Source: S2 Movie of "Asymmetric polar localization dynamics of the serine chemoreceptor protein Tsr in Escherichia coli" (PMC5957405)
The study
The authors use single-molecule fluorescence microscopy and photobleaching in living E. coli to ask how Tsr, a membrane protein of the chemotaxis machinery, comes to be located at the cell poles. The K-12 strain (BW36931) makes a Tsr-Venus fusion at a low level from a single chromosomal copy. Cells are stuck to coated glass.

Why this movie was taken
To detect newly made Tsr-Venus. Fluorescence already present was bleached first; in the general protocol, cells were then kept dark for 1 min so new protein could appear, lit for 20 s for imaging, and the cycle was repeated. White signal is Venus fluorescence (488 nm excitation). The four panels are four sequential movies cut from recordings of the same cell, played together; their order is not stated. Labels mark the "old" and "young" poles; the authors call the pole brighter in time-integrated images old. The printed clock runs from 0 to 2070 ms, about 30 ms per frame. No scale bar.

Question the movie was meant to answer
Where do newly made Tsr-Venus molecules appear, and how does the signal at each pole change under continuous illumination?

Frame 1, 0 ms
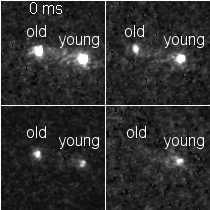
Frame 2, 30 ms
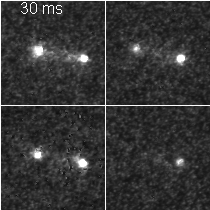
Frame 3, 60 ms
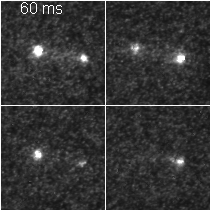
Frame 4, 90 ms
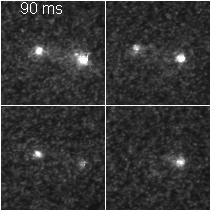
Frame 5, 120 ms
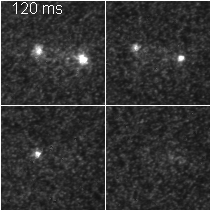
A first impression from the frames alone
The young pole may hold Tsr less tightly: faint light lies beside it when its spot dims or vanishes. Seen: in the first recording a faint streak lies midcell of the young pole at 30 ms as its spot shrinks, a small side spot is present at 90 ms when it brightens, a patch lies toward midcell at 390 ms between two bright states, and a broad patch lies near the pole at 480 ms. The fourth shows midcell-side haze at 0-120 ms, and the second shows haze midcell of the young pole at 150 ms when that spot goes. Such tails are less evident at the old pole, although a short one appears at 690 ms in the first recording. Inference: some drops and returns could be receptors leaving and re-entering a small, weakly capturing young-pole array, with blinking on top. The notes judged these events one at a time and did not compare the recordings as a pole-specific pattern. Each patch is near background, so the pattern is tentative.

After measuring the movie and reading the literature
Light beside young pole does not mark escape
In one bacterium filmed four times, faint receptor light is somewhat stronger beside the young pole, but in none of nine sudden dimmings of that pole did light between the poles increase, so most of the flicker looks like dye molecules going dark, not receptors leaving.

The test that would settle this, the same cells after fixation, is not among the files, and every drop analysed comes from one cell filmed four times. What follows is limited to that.

Tsr is a chemoreceptor that gathers in arrays at the cell poles. The first reader saw faint light on the midcell side of the young pole when its spot dimmed, and wondered whether receptors were slipping out of a weak array and returning.

The faint light is partly real. With both spots lit, a window midcell of the young pole reads 33 against 24 at the old pole, in all three recordings that allow comparison. Close to the spot the excess nearly vanishes when the young spot is no brighter than the old; further out it remains. Among the other movies the young flank is the brighter in only one of five. Some patches stand clear of noise, such as 390 ms in the first recording and 150-180 ms in the second; the 30 ms streak has an equal peak at the old pole, and the 480 ms patch is at noise in the flank.

The link to escape fails. At nine of nine large young-pole drops the cell lost light, and in none of nine did light between the poles rise. The flank rose in two of nine, within noise. Spot halo could hide a small transfer, so I corrected for it: on average 0.01 of the lost light (SE 0.04) appears in the flank, though single drops allow up to 0.13, and five of nine are positive. The window does register a visible lone molecule. The other movies show no trade-off at the young pole, but would miss a 10% transfer.

The likeliest reading is a few Venus molecules going dark, over a fading diffuse pool. Cause is untested: large returns, the mark of blinking, occur at the young pole only in the first recording, and a molecule moving out of focus would also take its light away.

That the young pole holds Tsr loosely is already the paper's conclusion, on better evidence: a sheltered dim pole lost 90% of its signal (50 cells), a bright one 25% (21 cells), and localisation maps show mobile receptors near the young pole. The supplement plots this movie's polar traces but not the light beside the poles. What remains is a caution from one cell: this flicker should not be counted as escape.

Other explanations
(a) Escape and recapture at a weak young array (first reader). For: side light excess; separate patches in panel 1 frame 14 and panel 2 frames 6-7; after halo correction the flank rises in 5 of 9 drops, at most 0.13 of the loss; the paper's shutter test. Against: mean transfer 0.01; body rises in 0 of 9; lag +1 r is -0.22 young and -0.25 old, not pole-specific and as expected from regression to the mean. Main cause about 0.08; contributor to a few drops about 0.3.
(b) Escape out of view: a molecule that moves to the far membrane leaves the focus or the near-TIRF light. Also gives total loss, and fits the reported loose pole. At the paper's D=0.4 um2/s it moves about 0.2 um per frame (inference), so complete loss in one frame is unlikely but not excluded. About 0.15.
(c) Side light is only halo, saturation and compression. For: flank tracks spot; artefact edges in panel 1 frames 4, 12, 15; excess 0.2 at 7-12 px when the young spot is no brighter. Against: 7.3 at 9-16 px; patches after the spot is off. About 0.3 for the excess.
(d) Geometry: the old spot may lie further from its tip (outer flank 13.0 old, 8.4 young). Contributor about 0.25.
(e) Focus or stage shift: panel 1's old spot stays at 150-156 when the young falls to 10. Below 0.03.

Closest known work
Nearest: PMC5957405 (source, opened): same conclusion that the young pole holds Tsr loosely, from shutter bleaching and localisation maps. Left as new: only the test that this movie's side light does not trade with its spot, a negative result from one cell. PMC6202326 (passages opened): Tar::mEos2 tracking, mobility depends on complex size and differs between polar and lateral regions; no old-young escape comparison in the passages read. PMC2691949 (passages opened): PALM of fixed cells, stochastic cluster assembly; no exchange by pole age seen. PMC3203854 (passages opened): FRAP of cluster proteins and Tar receptors, with rapid recovery of a freely diffusing pool; no old-young comparison seen. PMC4571581 (abstract only): eYFP, a relative of Venus, blinks fast and photoactivates reversibly.

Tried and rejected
Not possible: fixed cells, raw data, many cells. Measurements that went against my reading or were mixed: in-minus-out correlation old -0.19, young +0.17, so any hint of transfer is at the old pole (old share 0.08, CI -0.02 to 0.17); panel 2 young r=-0.21, n=7, permutation p=0.34; halo-corrected flank rises in 5 of 9 young drops; lag +1 correlations weakly negative at both poles; S3 old pole r=-0.19, CI -0.44 to 0.17, but 98% saturated; young-side flank excess nearly absent at 7-12 px with matched spots and present in only 1 of 5 other movies. Other movies: observed young r +0.05 to +0.10, where a 30% transfer would give -0.18 to -0.25, so 10% would pass unseen. Frame 1 left out: labels and different display. First script failed on import.

